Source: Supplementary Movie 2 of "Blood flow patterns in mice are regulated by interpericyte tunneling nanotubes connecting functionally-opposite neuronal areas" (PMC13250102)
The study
The authors use two-photon microscopy (TPLSM) in living, anaesthetised adult mice to study interpericyte tunneling nanotubes (IPTNTs), thin tubes joining pericytes on separate capillaries. They ask how these relate to capillary blood flow and to the light responses of nearby retinal ganglion cells (RGCs).

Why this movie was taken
It illustrates how RGCs around an IPTNT-connected capillary pair are recorded and classified. Intravitreal TRITC-lectin (red, opening view) labels vessels and the IPTNT; printed labels mark the IPTNT (dotted line) and the slower and faster capillary. In the green view, RGCs express the calcium sensor GCaMP6f from an AAV (brighter when calcium rises), and injected fluorescein fills the vessels. Circles and text mark RGCs by response class, such as OFF or ON-OFF. In these experiments a 1 s or 3 s light flash is given; the detector shuts off during the flash and blank frames are removed. Calcium was acquired at about 14 frames per second; playback timing is not stated. Scale bar 20 µm.

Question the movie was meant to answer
How does calcium in individual RGCs near the two connected capillaries behave around a light stimulus?

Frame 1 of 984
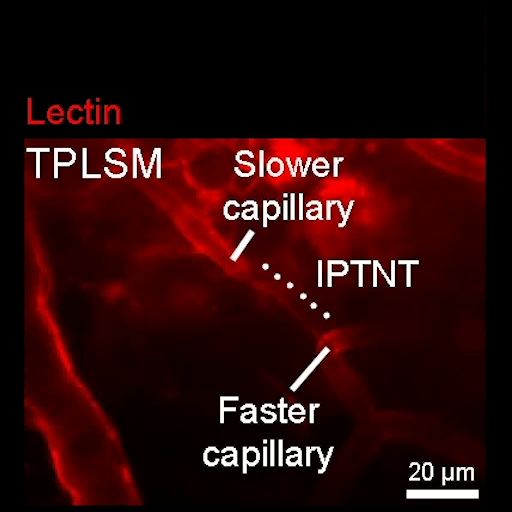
Two capillaries in the superficial retina of a living mouse are joined here by a nanotube between their pericytes, the contractile cells that wrap capillaries and can adjust their diameter. Lectin binds sugars on the vessel walls and basement membrane, so each vessel appears as paired walls around a dim lumen. The slower capillary tapers toward a thin lectin-positive strand, the IPTNT, which runs nearly 30 µm, alongside the shorter dotted line, to the faster capillary. A much wider vessel, probably an arteriole or venule, passes nearby.

In earlier work, pericytes joined by such bridges showed synchronised calcium transients, and light changed the diameters of the linked capillaries in opposite directions (PMC12321763). Active neurons normally draw more local blood flow, so the RGCs around this pair could both drive and depend on that balance. RGCs receive photoreceptor signals through bipolar and amacrine cells; ON cells fire at light onset, OFF cells at light offset and ON-OFF cells at both. Firing admits calcium, which GCaMP6f will report after the flash.

For now the frame gives only anatomy. The "slower" and "faster" labels come from the authors' flow measurements, since lectin shows walls rather than moving blood, and RGC activity is not yet visible. The diffuse bright patches near the slower capillary cannot be assigned to a cell type from lectin alone.

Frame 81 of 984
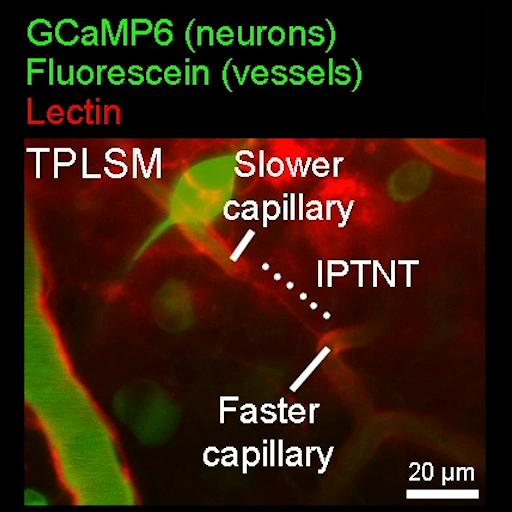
The neurons and the blood plasma now become visible around the connected pair. This is an added channel rather than a response, since the anatomy had not changed. Fluorescein fills the wide vessel between its lectin-lined walls and, more faintly, both capillaries, so plasma reaches both sides of the pair. The IPTNT shows no clear fluorescein, which fits a pericyte process rather than a perfused capillary, although a very thin lumen could go undetected.

At least four GCaMP6f-expressing cells, probably RGCs, lie within tens of micrometres. The largest, a soma nearly 20 µm across with a tapering process, overlaps the slower capillary and occupies a rounded gap in the lectin labelling. Its size suggests an alpha-type RGC, but that is a guess. Several dimmer cells look paler in the middle, probably because GCaMP6f is largely kept out of the nucleus.

The large cell's brightness could reflect strong expression, focus or high resting calcium; only its change after the flash will report activity.

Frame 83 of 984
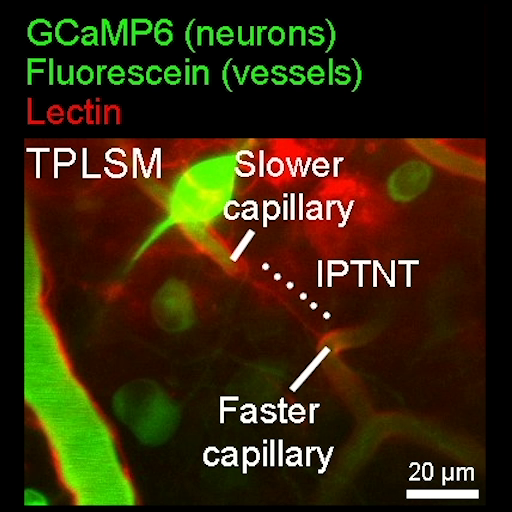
The neurons show no sign of a calcium response over these two frames. GCaMP6f in every cell and fluorescein in the plasma brighten together, and plasma dye does not report calcium, so the shared rise is best explained by the added channel still fading in. A real light response should differ between RGCs and leave the vessels unchanged.

The stronger signal does clarify the neurons. The cell beyond the slower capillary now has a distinct cytoplasmic rim around a dimmer centre, supporting nuclear exclusion of GCaMP6f. Beside the wide vessel, what could pass for one cell looks like two touching somata: one dark-centred, the other more evenly filled, perhaps because the focal plane cuts its cytoplasm or because some sensor has entered its nucleus. Faint threads between the somata and the faster capillary are probably RGC dendrites or axons. The IPTNT still shows no clear fluorescein, again fitting a process that carries no plasma.

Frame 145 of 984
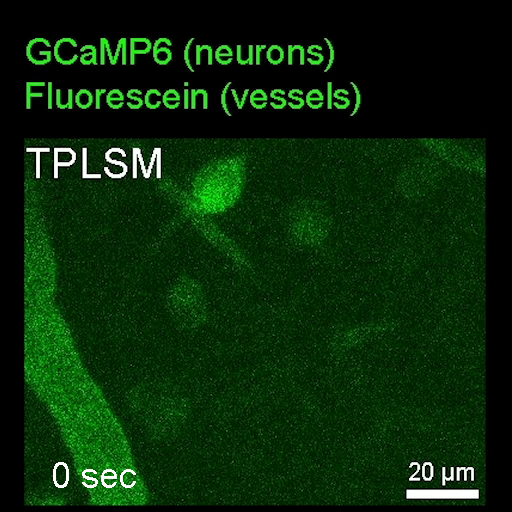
The neurons are now at the start of a timed calcium recording (the clock reads 0 sec), so their brightness here is a starting level and not yet a light response. Nothing biological changed while the anatomical view was held. The switch to noisier single-channel imaging, probably at a slightly different depth, means that cells' dimming since then cannot be read as falling calcium.

The large soma is still the brightest neuron, but it looks smaller and lies beside the slower capillary more than over it, which weakens my alpha-type guess. A rounded soma also appears on its far side across that capillary, where the printed label partly hid the tissue; focus or higher calcium could explain it. The two touching somata and the cell beyond the slower capillary are barely above background, consistent with low resting calcium, weak expression or defocus.

Plasma dye still fills the slower capillary and faintly marks a segment of the faster one, with no visible fluorescein along the IPTNT between them.

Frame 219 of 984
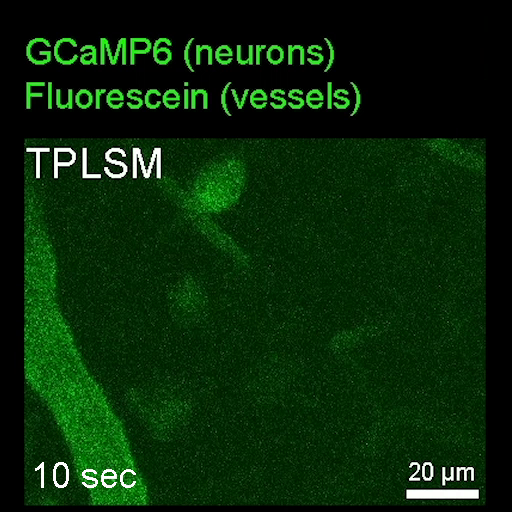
Several RGCs lower their calcium from a raised starting state, each with its own time course, mostly within the first 5 s. The soma across the slower capillary fades to background within about 3 s and stays there. The soma between that capillary and the wide vessel first brightens about threefold, peaks within the first second, and is close to its steady faint level by 5 s. The touching somata do not decline. These changes are cell-specific while the vessels hold steady, so falling calcium explains them better than a focus shift, which supports the higher-calcium explanation I offered for the far-side soma.

No flash is marked here, so this may be spontaneous firing. It may also be a response to scanning itself: two-photon light can excite photopigments, and other retinal studies wait 15 to 30 s after the laser starts before stimulating (PMC9276698, PMC11717361).

The large soma dims more slowly, losing about a third of its signal by the end of this stretch, through falling calcium or bleaching; circulating fluorescein is renewed, so steady vessels cannot exclude bleaching. Neither capillary changes width clearly.

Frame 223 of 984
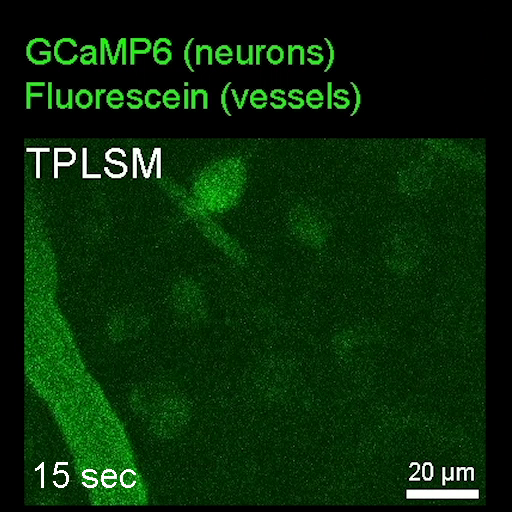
The RGC network has just answered a light flash, marked as the clock turns from 10 to 15 s: calcium rises in several neurons at once. Somata that were at background now stand out, including one roughly 25 to 30 µm from the large soma, two fainter, ring-like cells beyond it, and one beside the wide vessel. The soma between that vessel and the slower capillary does not change, the touching somata barely do, and the vessels keep their brightness and position, so neither a general gain in signal nor movement of the tissue explains the rise.

Underneath, bipolar cell glutamate probably depolarises these RGCs, and spiking opens calcium channels.

Which cells are ON or OFF is still unclear. The detector was off during the flash, so this could be decaying ON calcium, a fresh OFF response or both. The large soma looks brighter than in the flash-marked frame, but it had dipped there and is only back near its earlier level. Neither the slower capillary nor the wide vessel shows a clear width change.

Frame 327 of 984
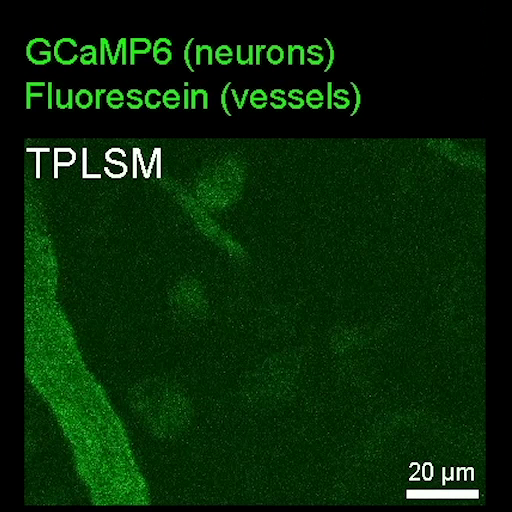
The RGCs are now clearing the calcium they took up around the flash, each on its own schedule. The soma beside the wide vessel and one ring-like cell fade while the clock still reads 15 sec, and the other ring-like cell is gone soon after 20 sec. The neuron about 25 to 30 µm from the large soma brightens further for about 2 s, then declines slowly and nears background about 10 s after the flash. The large soma also climbs for 2 to 3 s before dimming to about 30 sec; this rise makes bleaching alone unlikely.

One cell does the reverse. A faint soma midway between the touching somata and the faster capillary brightens slightly at the flash, then drops to less than half its earlier level within about 6 s and recovers between roughly 28 and 35 s. The neighbouring capillary's dye stays level, so this probably reflects suppressed and then resumed firing, perhaps through amacrine inhibition.

Pumps and exchangers probably remove the calcium once spiking slows. GCaMP6f usually decays within about a second, so the longer signals suggest continued firing or slow calcium clearance. The staggered timing, with vessels nearly steady, argues against focus.

The soma between the slower capillary and wide vessel stays nearly steady, and neither vessel clearly changes width. ON and OFF identities remain unresolved.

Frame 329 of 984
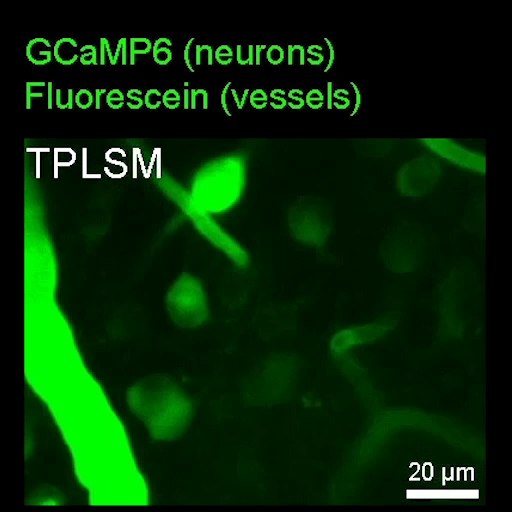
The neurons have not suddenly raised their calcium. The clock is gone and plasma dye brightens along with every soma; this view matches an average of the whole recording at higher contrast, so brightness cannot be compared with single moments.

It does confirm which cells produced the flash signals. The neuron 25 to 30 µm from the large soma and the two ring-like cells are distinct somata, so fading to background meant calcium fell below detection while the cells stayed in place. Their dim centres again fit nuclear exclusion of GCaMP6f. The large soma is about 19 µm long and 12 µm wide, so it is as long as I first estimated but narrower; this leaves the alpha-type guess open. A thin process continues from it past the slower capillary, probably a dendrite or axon.

Plasma dye now traces the faster capillary through a sharp bend toward a faint branch point. The slower capillary's dye column still ends abruptly, probably where it changes depth, and no dye-filled channel bridges the pair, consistent with an IPTNT that carries no plasma.

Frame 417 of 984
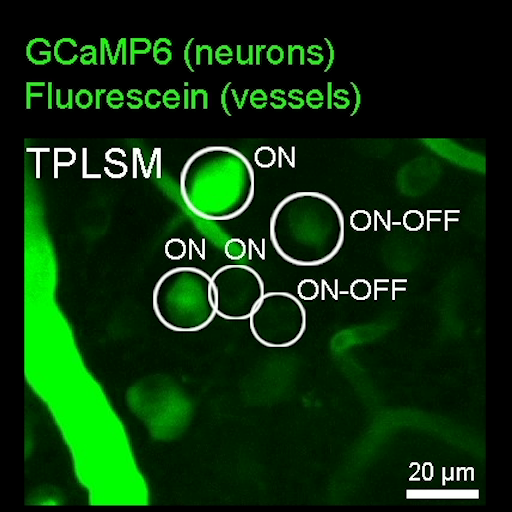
The RGCs show no new calcium change here: every soma and vessel holds its brightness, and what is added is the authors' sorting of five cells. A circle about 50 µm across, centred near the visible end of the slower capillary, probably defines its neighbourhood. Within or at the edge of it, three RGCs are labelled ON and two ON-OFF, so this group contains no pure OFF cell.

The large soma is ON. The neuron 25 to 30 µm from it is ON-OFF, so its sustained, late-peaking rise could include an OFF component. ON-OFF cells typically have dendrites in both synaptic layers, receiving ON and OFF bipolar input.

The soma between the slower capillary and wide vessel is also ON, although it showed no rise after this flash; its only large signal came as scanning began, which would fit an ON cell excited by the laser. Its class, like those of the other ON and ON-OFF cells that are barely visible here, probably rests on responses this recording does not show. The ring-like cells remain unclassified.

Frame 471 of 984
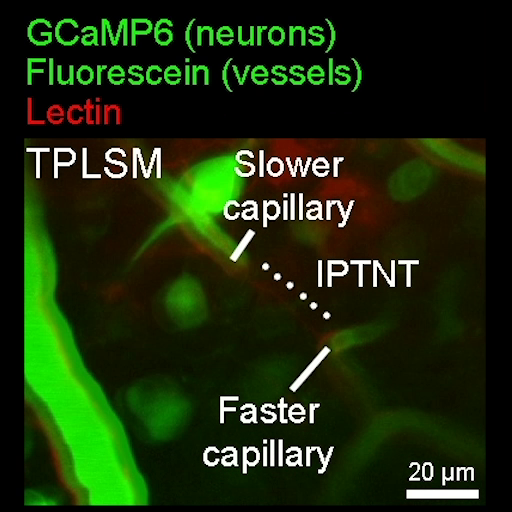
The RGCs around the slower capillary show no calcium change while the ON and ON-OFF labels are held. The view then returns to anatomy with lectin added, so the shift in soma brightness is a change of image, not a response.

With lectin back, the classified cells can be placed against the nanotube. The two nearly invisible RGCs sit beside it: the ON cell just past the visible end of the slower capillary, and the ON-OFF cell with its centre about 7 to 8 µm from the strand's middle, once the offset between the two views is allowed for. Activity released there could plausibly reach both pericytes, but nothing here shows signalling between neurons and the IPTNT.

The large ON soma narrows toward a tapering process that crosses the slower capillary, strengthening the case for a dendrite. Fluorescein again does not clearly fill the strand. The faster capillary's neighbours remain unclassified.

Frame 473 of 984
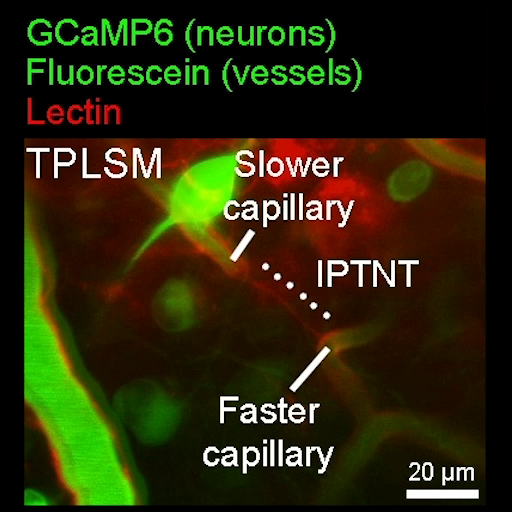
The retina shows no new physiological event here; the earlier calcium view is still giving way to the anatomical one. The somata and the wide vessel's edge seem to shift together by a few micrometres, so this is a mismatch between two recordings, not cell movement. The faint fringe outside the lectin wall is probably the outgoing view, so the vessel has not constricted.

With lectin stronger, the IPTNT is a continuous thread from the tapered end of the slower capillary to the bend of the faster one. It has no obvious fluorescein, which again favours a pericyte process without flow, though lectin alone cannot prove its cellular origin.

The large ON soma overlaps the slower capillary again and is about 17 µm wide, against 12 µm in the calcium view, so that view may have cut a different depth and does not count against an alpha type. Its process emerges on the capillary's other side, probably a dendrite or axon passing close to the wall.

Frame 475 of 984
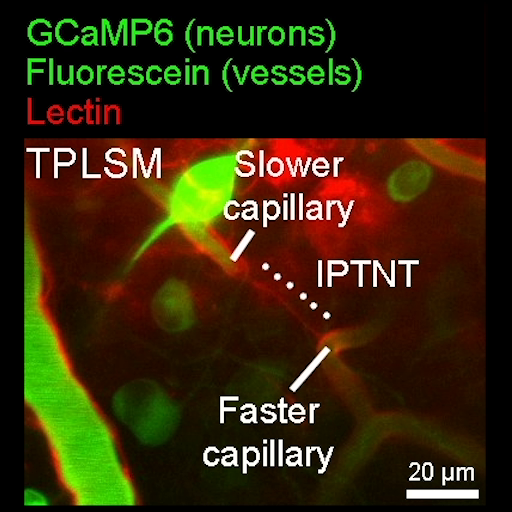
The retina shows no new physiological event: the anatomical view has finished replacing the calcium view, so the small gains in lectin and GCaMP6f brightness are not responses. The faint fringe outside the wide vessel has gone while its lectin wall stayed in place, which confirms that the vessel did not constrict.

The clean view sharpens the nanotube's origin. Lectin-lined walls flank the slower capillary's plasma and close around its visible end in a rounded cap, from which the IPTNT leaves. That cap could be a pericyte cell body, or simply the wall where the capillary turns out of the focal plane; lectin alone cannot decide.

The capillary's wall signal also continues across the large ON soma, so the two overlap in projection and probably lie very close in depth. The ON soma between the slower capillary and wide vessel now shows a rim and dimmer centre, as expected if its nucleus largely excludes GCaMP6f.

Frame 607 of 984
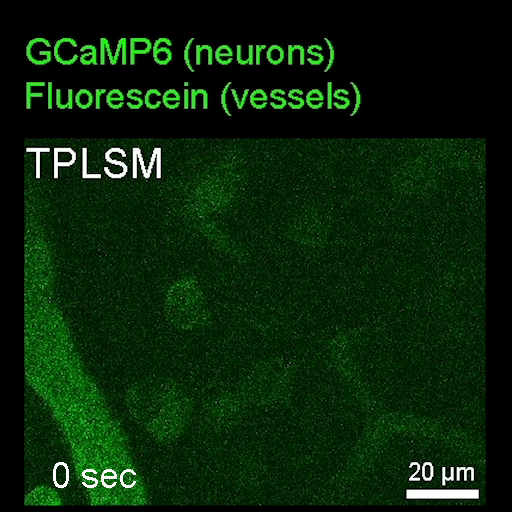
The RGCs are at the start of a second timed calcium recording, now directed at the faster capillary's neighbourhood, and most show only weak calcium signal. No response has occurred yet: the clock reads 0 sec, and the anatomical view before it was unchanged.

The large ON soma, the brightest neuron in the first recording, is now a diffuse patch barely above background. Lower calcium could explain this, but so could a different focal plane, since plasma dye now traces the faster capillary from its bend to the branch point. Two faint cell-like profiles lie between that capillary and the touching somata, where the label had covered the tissue. The one closer to the capillary is the cell that dimmed and recovered after the first flash, now brighter; the other, beside the touching somata, is new and probably another RGC. The ON soma between the slower capillary and wide vessel shows a clear rim, again fitting nuclear exclusion.

Both edges of the wide vessel are offset by a few micrometres in the same direction as nearby somata, so this is registration between recordings, not dilation. No dye-filled channel bridges the pair.

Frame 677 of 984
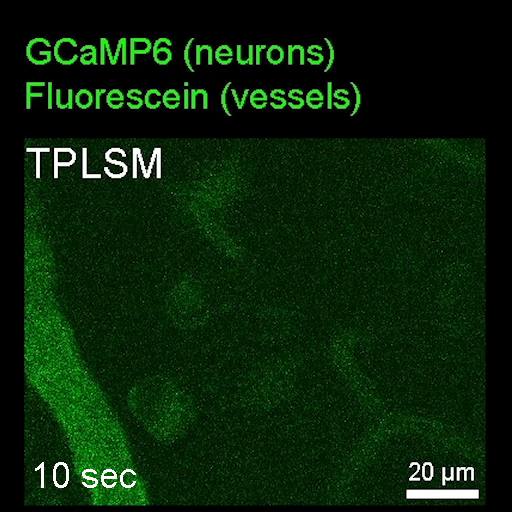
The RGCs again settle from a raised starting state, as in the first recording, and no flash response is visible yet. Early on, while the clock still reads 0 sec, the ON-OFF neuron 25 to 30 µm from the large ON soma, a ring-like cell beyond it and the profile nearest the touching somata all fade to background. The ON soma between the slower capillary and wide vessel dims just as early, then stays faint, and the large ON soma declines more slowly over about 10 s. The profile closer to the faster capillary flickers but keeps its overall level, and the touching somata hold steady.

A second such decline strengthens the idea that laser onset excites the retina and RGCs then adapt, with calcium being cleared as firing slows. Plasma dye in the faster capillary and its branches stays level, so focus explains little of it. One bright profile across the wide vessel vanishes too, which may be a cell or a vessel. The wide vessel keeps its width.

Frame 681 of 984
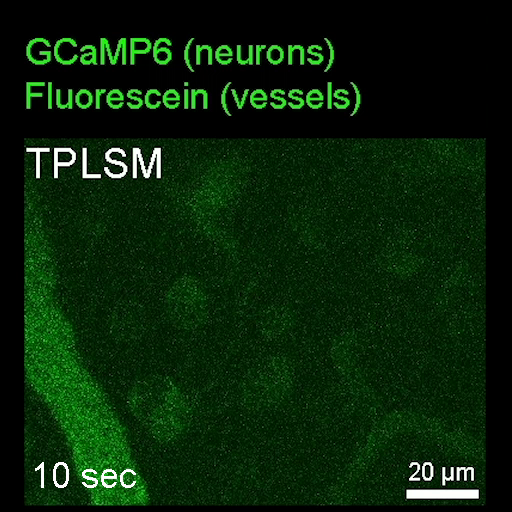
The RGCs around the faster capillary answer this recording's marked flash. Just after the light label, several somata rise out of the background together: the ON-OFF neuron, the lower of the two ring-like cells, a faint cell beside the wide vessel and a small profile near the nanotube. The large ON soma brightens modestly; the ON soma between the slower capillary and wide vessel rises no more than its usual flicker. The larger profile between the faster capillary and the touching somata peaks while the label is on and is already back at its earlier level in the next frame. Bipolar input and spiking probably drive the calcium entry, but the hidden flash period still prevents separating ON from OFF components.

The faster capillary's dye looks weaker for this one frame. However, its branches, the slower capillary and the touching somata do not follow and the tissue does not shift, so a focus change is a poor explanation for rises confined to particular cells. The wide vessel keeps its width.

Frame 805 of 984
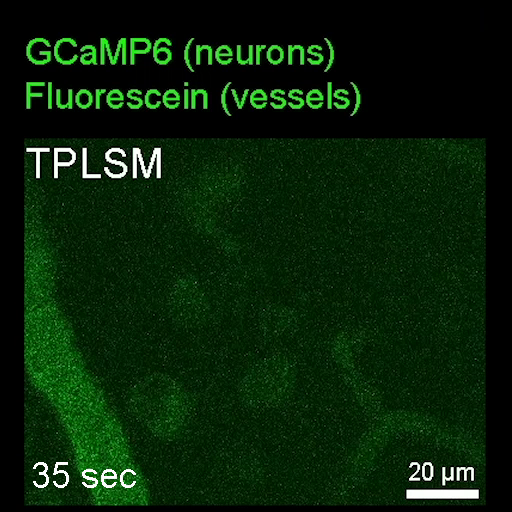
The RGCs lose most of their flash-related signal within about 5 s: the lower ring-like cell and the faint cell beside the wide vessel in about 2 s, the ON-OFF neuron by about 19 s on the clock. Plasma dye in both capillaries shows no matching change, so calcium clearance rather than refocusing explains the fading.

Two cells then follow a different course. The profiles between the faster capillary and the touching somata fall to about half their level before the flash for several seconds, then climb from about 20 s and peak near 28 s, the larger about 50% and the smaller about twofold above that earlier level. By 35 s the larger is back near its starting level while the smaller is still raised. Their neighbours and the faster capillary stay level, so this is probably neural: suppressed firing followed by a delayed rebound. The larger cell also dipped and recovered after the first recording's flash, which makes a link to light more likely than chance firing. Amacrine inhibition could produce the dip, and some mouse RGC types are known to fire below baseline after both brightening and dimming (PMC6119723), but the mechanism here is a guess. The rise comes too late for a simple OFF response.

The touching somata stay fairly steady, and neither the wide vessel nor the faster capillary clearly changes width.

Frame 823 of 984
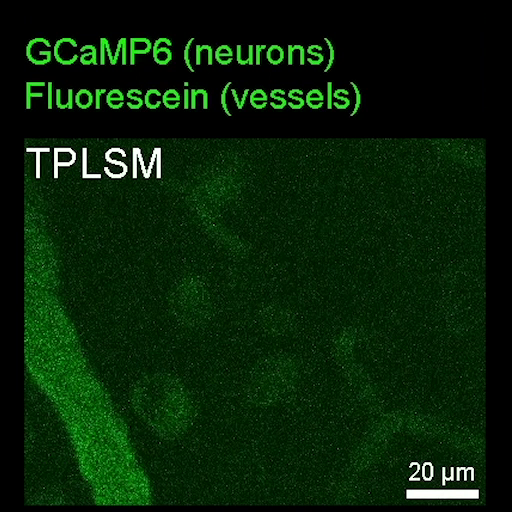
The RGCs show no new response as this recording ends, from about 38 s to just past 40 s. The touching somata keep their signal, and the ON soma between the slower capillary and wide vessel only flickers. Such a quiet tail fits neurons whose flash-driven firing has largely stopped, with pumps and exchangers holding calcium low.

The two profiles between the faster capillary and the touching somata are still visible and dim only slightly. As the clock turns to 40 sec, the tissue jolts: the large ON soma doubles in brightness for a moment while the two profiles, the touching somata and both capillaries' dye all weaken together, then mostly recover with the image slightly displaced. This is probably an eye or retinal movement that briefly brings another depth into focus. It shows what a real focus shift looks like here, affecting cells and vessels at once, unlike the earlier changes confined to particular cells. Neither capillary clearly changes width, and the wide vessel stays the same apart from that displacement.

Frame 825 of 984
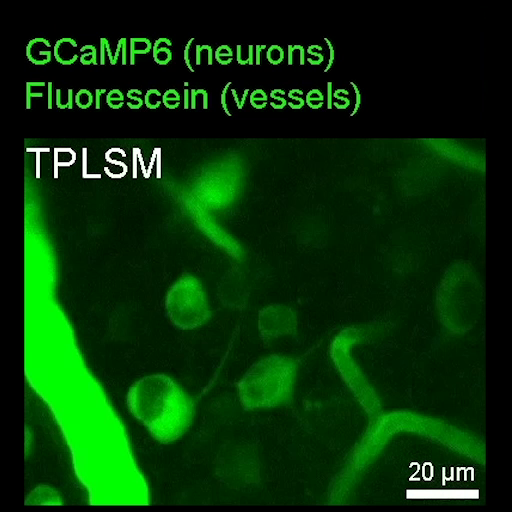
The RGCs around the faster capillary have not suddenly raised their calcium: plasma dye brightens with every soma and the clock is gone, so this is again an averaged view of the recording at higher contrast.

It confirms that the two profiles between that capillary and the touching somata are separate cell bodies. The larger is angular and sends a thin process toward the capillary's bend, probably a dendrite. The smaller lies so close to the nanotube's course that it may be the ON-OFF cell that was nearly invisible earlier. From the evenly filled member of the touching pair, a finer process runs about 25 µm toward the end of the slower capillary, possibly an axon or dendrite. A large oval cell about 20 µm long, with a dark centre, also shows clearly beyond the faster capillary's bend.

The faster capillary is sharp, while the ON-OFF neuron and the ring-like cells beyond it look dim and diffuse. They probably lie outside this recording's plane, and their signals were brief or small, so an average hardly shows them; this helps explain why their responses were weaker than in the first recording. No dye-filled channel bridges the pair.

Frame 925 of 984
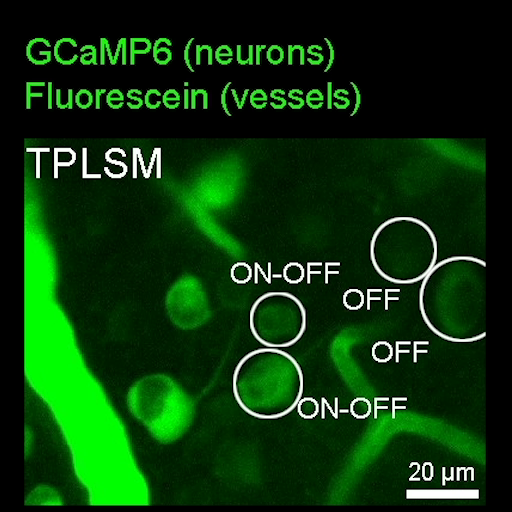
The RGCs show no new calcium change while the authors sort four cells around the faster capillary: somata and plasma dye hold steady. The neighbourhood circle, again about 50 µm across and centred near the capillary's bend, is crossed or bordered by two ON-OFF and two OFF cells, with no pure ON cell.

The ON-OFF cells are the two profiles near the nanotube. The smaller one sits exactly where the first set marked its nearly invisible ON-OFF cell, so one neuron is counted in both neighbourhoods. The OFF cells are the lower of the two ring-like cells and the large oval cell; the other ring-like cell stays unclassified. The lower ring-like cell rose abruptly after both flashes and cleared within a few seconds, as an offset response would, whereas the oval cell showed no clear change after either flash, so its class must rest on other recordings.

OFF cells are driven by OFF bipolar cells, which depolarise when photoreceptors release more glutamate as light ends. The slower capillary's group was three ON and two ON-OFF, so the linked capillaries may serve neurons with different timing of demand. That is a guess from very few cells, and neither capillary changes width here.

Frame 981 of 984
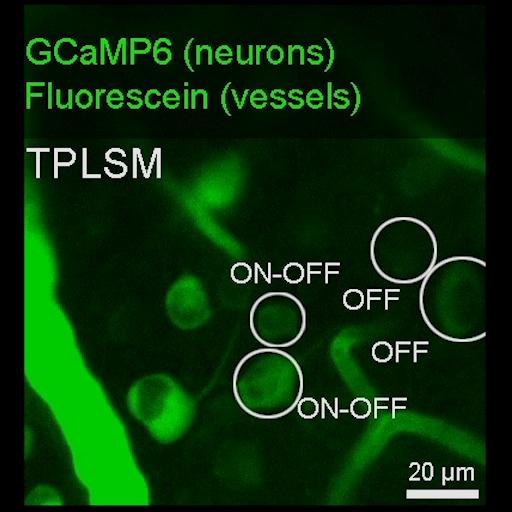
The RGCs show no new calcium change as the movie ends. Somata, plasma dye and even the printed labels dim together, so this is a closing fade and not calcium clearance. The touching somata, the fine process leaving them, and both capillaries keep their outlines, and the wide vessel keeps its width. As the title panel thins, the distant vessel can be followed further as a curved, plasma-filled tube, so this pair sits within a larger perfused network.

Overall, the movie shows that RGCs near the two linked capillaries change calcium at different times, and the authors' labels differ between the neighbourhoods: three ON and two ON-OFF by the slower capillary, two ON-OFF and two OFF by the faster, with one ON-OFF cell belonging to both. If activity drives local flow, the pair might have to balance competing demands, but that remains a guess. The movie measures neither flow nor pericyte calcium, and it shows only one flash per recording, with the flash period itself hidden.

